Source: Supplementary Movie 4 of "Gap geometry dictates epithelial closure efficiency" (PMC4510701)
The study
The authors grow confluent MDCK (canine kidney epithelial) sheets around PDMS stencils of chosen shapes on fibronectin-coated substrates. Lifting the stencil leaves a damage-free, cell-free gap whose edge can bulge into the gap (called positive curvature) or away from it (negative curvature). They study how cells close such gaps.

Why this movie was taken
It follows cell-substrate adhesions in live cells during closure. The cells stably express GFP-actin (green, widefield fluorescence) and transiently express red-tagged paxillin, a focal adhesion marker (red, TIRF, which shows only the layer next to the substrate). The caption calls the tag mCherry; the methods say mApple. Because transfection is transient, not every cell need show red. Single merged panel, 31 frames, one image every 5 min according to the caption. No drug treatment is mentioned. No clock, scale bar or labels are seen in the first and last frames; the gap shape and fibronectin dose are not stated for this movie.

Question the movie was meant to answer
How are focal adhesions distributed and oriented relative to the gap edge, and how do they change over time?

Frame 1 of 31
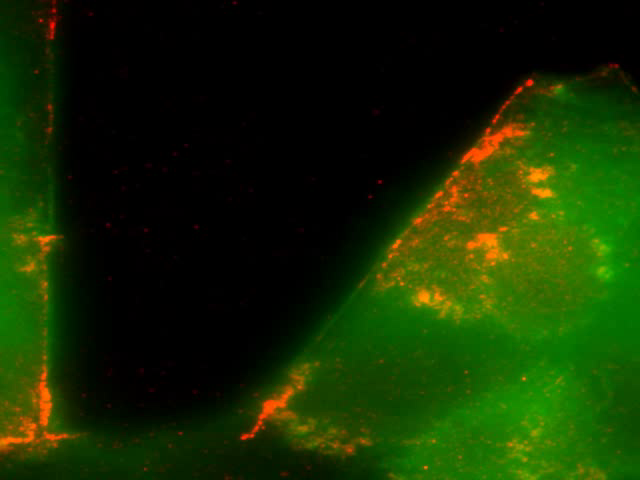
This is a damage-free gap in an MDCK sheet: cells joined by cadherin junctions border bare fibronectin exposed when the stencil was lifted. Epithelia close such gaps in two main ways. Edge cells can crawl, with Rac- and Arp2/3-driven lamellipodia building adhesions that pull against the substrate, or they can assemble a contractile actomyosin cable that runs from cell to cell and tightens along the edge. Paxillin marks integrin adhesions, so their orientation hints at how force is passed to the substrate: crawling usually gives adhesions pointing into the gap, whereas a cable anchored to the substrate would favour adhesions lying along it.

At this moment the edge looks smooth and taut, with no broad lamellipodium. Paxillin-expressing border cells hold a row of small adhesions along the margin, plus larger elongated clusters mostly parallel to it, some near bends in the edge. Further patches lie beneath the cell body. A faint GFP-actin line follows parts of the margin, suggesting a cable, though widefield haze from thick cells obscures it. Where the two flanks meet, the margin curves away from the gap; paxillin is sparse there, perhaps because those cells are untransfected. A single frame cannot show whether these adhesions are stable or pulling.

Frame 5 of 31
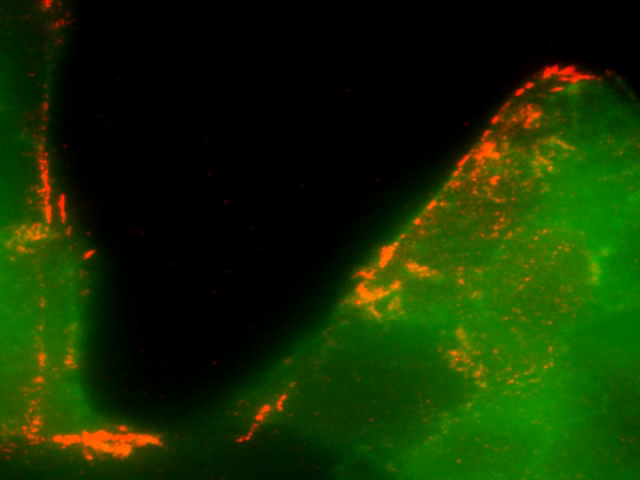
The left flank has begun to crawl. Over about 20 minutes, its lower cell pushes forward onto bare fibronectin, starting near the border with its upper neighbour and spreading down the flank. The old line of paxillin stays where the edge used to be, now beneath the advancing cell and thinning, so these adhesions were gripping the substrate rather than travelling with the margin. Small new adhesions assemble ahead of it, some angled into the gap, as expected if Rac-driven actin growth is extending a lamellipodium.

The deep end of the right flank also sends out a ruffled, GFP-actin-rich protrusion by 10 minutes, which passes its old adhesions and then stalls. Elsewhere, adhesions still follow the edge: the upper left neighbour strengthens a streak along its margin, and the cluster in the inward-curving corner reorganises from along the flank to along the corner's base. The outward bulge rounds and gains adhesions while patches under the cell body disperse, showing turnover.

A thin GFP-actin line persists along the upper left margin and the right flank's straight side, where the edge hardly moves, and is lost where cells protrude. Crawling and a tensioned edge therefore probably coexist; no unbroken cable is seen around the corner.

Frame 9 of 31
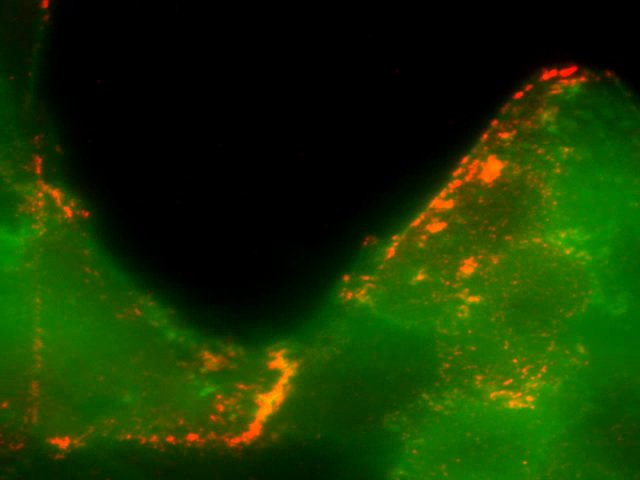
The lower left cell is filling the inward-curving corner and sweeping across to the right flank. Over about 20 minutes, its paxillin first extends along the corner's base, ahead of the thick cell body, then turns up the opposite side. It ends as a thick band where this cell appears to meet its right-hand neighbour, leaving only thin puncta along the base. Adhesions thus assemble at the newest contact and disassemble behind it, probably supporting a thin protrusion that crawls along the corner wall; which cell owns each adhesion in the band is uncertain.

The corner's margin is now a broad, shallower arc, with small, scattered adhesions behind it rather than a dense edge-parallel row. That could reflect crawling, a contractile margin shortening between its two flanks, or both; no continuous actin cable is resolved. The right flank barely advances: its bulge and straight side keep a row of edge-parallel adhesions, while the patches beneath them continue to turn over.

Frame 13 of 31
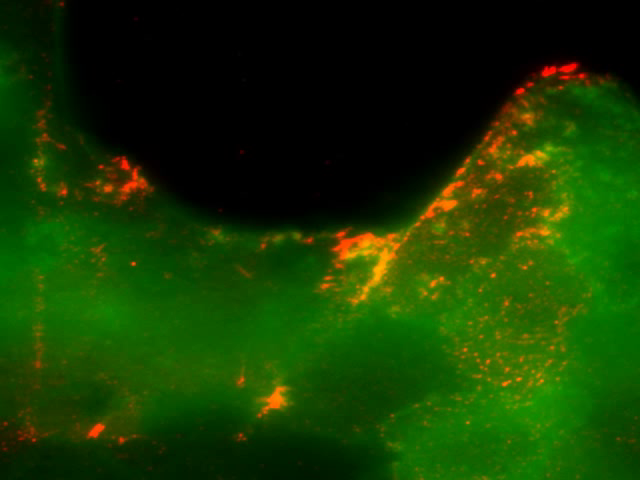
The corner is filling as its margin climbs between the two flanks, flattening from a deep notch to a shallow arc. It advances steadily for about 15 minutes, then drops to roughly a quarter of that pace once nearly flat. Because a tensioned edge loses inward pull as its curvature falls, this fits a contractile margin, though crawling along the flanks could do the same. GFP-actin, absent as a line here 20 minutes ago, now gathers along the arc as a beaded band and meets a stronger, straight line running up the right flank. It could be an edge bundle starting to assemble or small ruffles in a row.

Where the margin meets the right flank, paxillin builds successive dense clusters farther up that flank, leaving short streaks that thin out behind. By now the cluster has arms along both margin and cell border. Its brief cup shape, fringed by streaks, could also mean the right-hand cell is protruding under its neighbour. On the left flank, adhesions swing to point into the gap, then regroup at the advanced margin, consistent with local crawling.

The old corner-base line persists for about 10 minutes before breaking into isolated clusters. The right bulge barely moves, keeping its tip and edge-parallel adhesions while inner patches turn over.

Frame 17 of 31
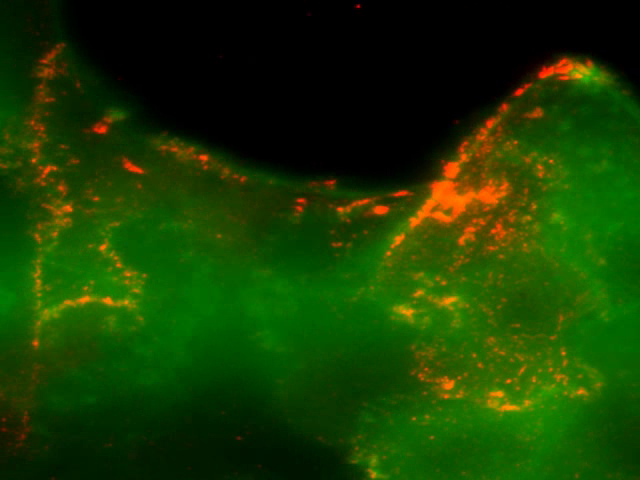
Crawling leads, and then an actin bundle forms along the new edge. From 65 to 75 minutes the margin climbs again at more than half its earlier pace although it keeps losing its bow, so the previous slowing was a pause and curvature-driven tension alone is less convincing for this stretch. The left part advances farthest. There, paxillin first gathers in patches behind the edge, which then break up and give way to small adhesions at an uneven, thin front, as expected of a lamellipodium.

By 80 minutes the front smooths and slows. An edge-parallel row of adhesions lines it, and a thin GFP-actin bundle now runs unbroken from the left part of the arc to the right flank. It probably spans more than one cell, though junctions are not labelled. This suggests protrusion followed by tension on the new grip.

At the right flank, the densest adhesions again shift up the border with the meeting point, while those behind thin out. The bundle and the margin's last streaks both run into this cluster, which may anchor them. One nearby adhesion holds its place for about 10 minutes, so individual sites grip while the population is rebuilt forward.

The old corner-base clusters have almost dissolved. The right bulge remains nearly stationary, but its tip adhesions enlarge and GFP-actin brightens beside them, perhaps signalling local reinforcement.

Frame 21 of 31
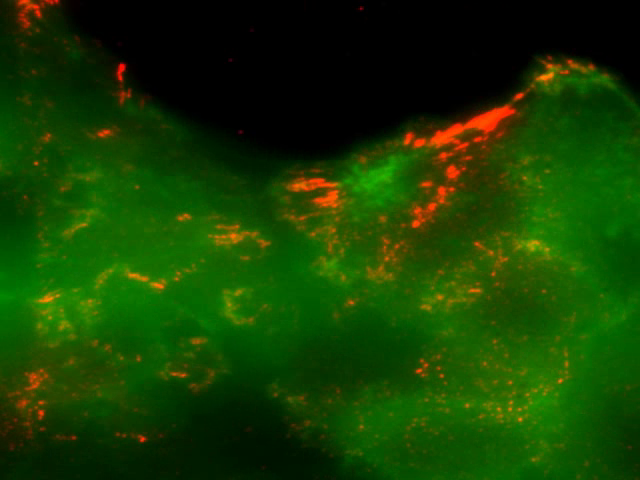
The centre of the arc stands still from about 80 to 95 minutes while both sides move. The left margin climbs, so the arc bows again to more than three times its depth at the last note. The GFP-actin bundle lies along this halted arc until about 90 minutes, then is no longer traceable at the centre as the edge starts forward again. An edge bundle is therefore not enough for advance: its pull may be balanced by its anchors.

The right flank's straight side, nearly stationary until now, also starts to advance. Over about 10 minutes a thin, uneven protrusion spreads past its old adhesion line and fills the angle with the margin. Small paxillin adhesions scattered ahead of that line fit a crawling lamellipodium, though its owner is unclear. Advance then slows, and the adhesions regroup into one massive edge-parallel plaque below the bulge and a cluster of streaks at the protrusion's other end. GFP-actin brightens between them where paxillin is sparse, perhaps a contractile network pulling on both anchors, or simply a ruffle.

The old flank line breaks up from its deep end. On the left, the long-lived adhesion column thins and breaks up, while paxillin loops behind it shift and fragment, possibly cryptic lamellipodia under neighbours. The bulge tip stays put but its adhesions shrink, so the reinforcement suggested earlier was temporary.

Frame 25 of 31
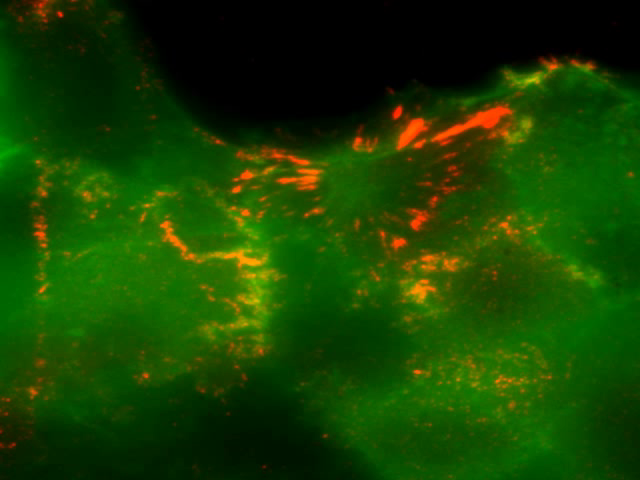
The cell in the angle beside the right flank now looks like one spread, tensioned unit. Its GFP-actin patch opens into a star: fine filaments radiate from a bright centre toward adhesions that elongate and point back at it on several sides, which favours a contractile network over the ruffle I also considered. Already within 5 minutes, and more sharply by 10, a straight bundle runs from this centre along the massive plaque to the base of the bulge, where it meets the next cell's actin-rich border. This is a local cable-like segment; it is not seen to continue across that border. Ahead of it, new adhesions form pointing into the gap, so a thin lamellipodium probably extends beyond the bundle while the plaque stays fixed and is overtaken. The actin centre later fades, but the adhesions persist, and by then another thin bundle follows the left side of the arc toward the corner streaks.

On the left flank, the edge advances after its old streak dissolves, and new streaks line the margin near the corner. Behind the edge, a paxillin- and actin-rimmed lobe spreads away from the gap, then breaks up within minutes; a second front builds facing rightward, its GFP-actin leading its paxillin. These strengthen the case for cryptic lamellipodia. The bulge tip holds, while a small protrusion begins filling its base.

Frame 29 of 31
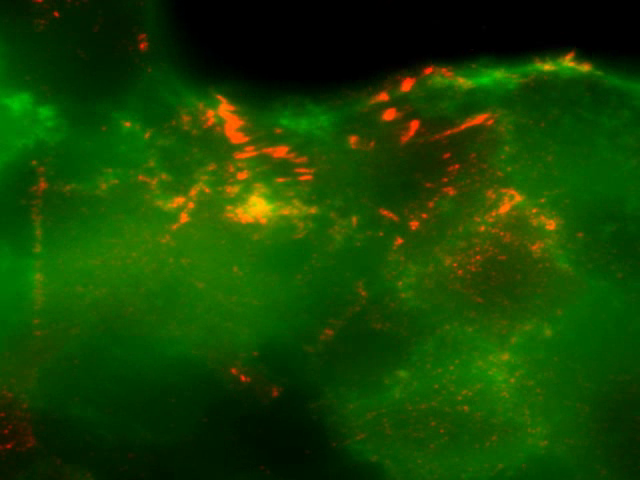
The corner margin speeds up, covering nearly twice the distance of the previous 20 minutes, while its old grips stay put. The edge-parallel streaks near the left corner hold their places for 20 minutes as the edge passes beyond them, and a new adhesion ahead grows from a small spot into a thick, steeply angled plaque. This suggests a site that matures under load. A diffuse GFP-actin patch appears late at the margin between the flanks, probably a ruffle or fresh protrusion, though a thin strand already links it to the right flank's edge.

Beside the right flank, the massive plaque thins to a streak once overtaken, while smaller adhesions assemble ahead. Protrusion fills the bulge's base. The edge GFP-actin there lengthens into a bright band that runs on past the almost stationary tip to its far side, so a cable now fits better than lamellipodial actin alone. The tip's own adhesions keep shrinking, and a few point outward.

Behind the edge, the right-facing front sweeps beneath or against its neighbour within about 10 minutes, then dissolves. A second paxillin- and actin-rich front forms across the rear of the corner streaks, its right half facing the gap with GFP-actin leading, then condenses into a patch within 5 minutes. Such repeated, redirected fronts favour cryptic lamellipodia, although cell overlap itself is not resolved.

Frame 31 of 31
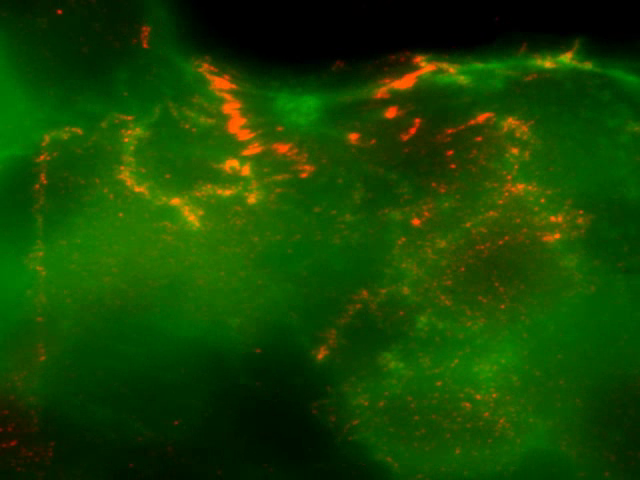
The margin between the flanks now looks like a small suspended arc pulling on grips at both ends. Over about 10 minutes, separate spots on its right side grow and join into one thick, edge-parallel plaque. The steep plaque on its left extends along the advancing margin. GFP-actin strands run between them through the central patch, where paxillin is nearly absent. Past the right plaque they meet the bright edge band that continues over the bulge tip, so an actin bundle now lines most of the margin from arc to bulge and probably crosses cell borders. The patch persists and becomes more compact, so a contractile actin node fits better than the brief ruffle I suggested, though myosin is not labelled. Faint new paxillin spots just ahead of the right plaque suggest that crawling continues there too.

The bulge tip sends out short spikes, probably filopodia, but barely advances. Behind the edge, the paxillin- and actin-rich patch dissolves within 5 minutes and a curved front, bowed away from the gap, replaces it; which way it is moving is not clear. Another patch comes and goes beneath the right side. The gap is still open: crawling builds new grips, and the edge-parallel ones probably anchor local tension.

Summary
MDCK cells close this gap by building new integrin grips at the front, dismantling most older ones behind, and bundling actin along edges that have just advanced. At 0 min the edge is smooth and lined mostly by edge-parallel paxillin, with a thin GFP-actin line along its straight stretches. By 20 min the lower left cell crawls forward, leaving its adhesions where the edge had been. By 40 min cells fill the inward-curving corner, and adhesions are dense where the flanks meet. The margin flattens, pauses near 60 min, then climbs again to 75 min with little bow left, so curvature-driven tension alone is an unlikely explanation there. At 80–90 min a GFP-actin bundle runs unbroken along the arc, whose centre halts from about 80 to 95 min while its left side climbs. From about 85 to 100 min the right flank's straight side protrudes, and by 105–115 min a star of actin filaments and an edge bundle join large adhesions there. By 150 min strands through a compact actin patch link plaques on both sides and meet a band running over the bulge. The gap's visible part has shrunk by about four fifths but stays open. The inward-curving side travels about ten times as far as the bulge tip. Crawling and edge contraction probably alternate and work together; neither Rac, myosin nor junctions are labelled, so their shares cannot be measured.

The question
The movie answers this partly. Adhesions concentrate at the edge, at corners and at flank meeting points, with dynamic patches beneath cells farther back. Most elongated adhesions near slow or taut margins lie along the edge (frames 1, 9, 17), while advancing regions build small adhesions, some pointing into the gap (frames 5, 11, 25). Over time, protrusion is often followed by edge-parallel or thick plaques and an actin bundle (frames 17, 21, 31). Individual sites stay fixed while the margin overtakes them, and the population is rebuilt forward (frames 25–31). In other MDCK gaps, adhesions lie across outward-bulging edges, which crawl, and along inward-curving edges, which contract (PMC12527913). The arc here partly fits that rule, but this stalled bulge keeps mostly edge-parallel adhesions, with a few pointing outward late. Edge tension may hold it back: in the study's ablation movie, a similar bulge advanced after the actin bundles beside it were cut. Mosaic paxillin expression, uncertain cell ownership and one field prevent a firm rule here, and force was not measured.

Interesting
First, a narrow paxillin column keeps reappearing near the original left edge, thinning and re-forming up to 150 min, long after the margin left. It may mark a fibronectin step made by the stencil, or simply a cell border. I am confident of the position, not the cause. Fluorescent fibronectin with a junction marker would separate these.

Second, paxillin- and actin-rich fronts form behind the edge, redirect and dissolve within 5–10 minutes. They may be cryptic lamellipodia, the protrusions that migrating MDCK cells extend beneath the cell in front (PMC8784505); moderately likely, since overlap is unresolved. Mosaic membrane labels in TIRF, plus Arp2/3 inhibition in follower cells, would test this.

Third, GFP-actin condenses between large adhesions where paxillin is sparse, at 100–120 and 140–150 min. The first patch is star-shaped, with filaments reaching toward surrounding adhesions, which suggests a contractile node within one cell; the second may sit on the multicellular edge. Both remain tentative. The bundle on the halted arc also shows that edge actin alone does not ensure advance. Myosin and E-cadherin imaging, traction microscopy and laser ablation of the actin would show what pulls.

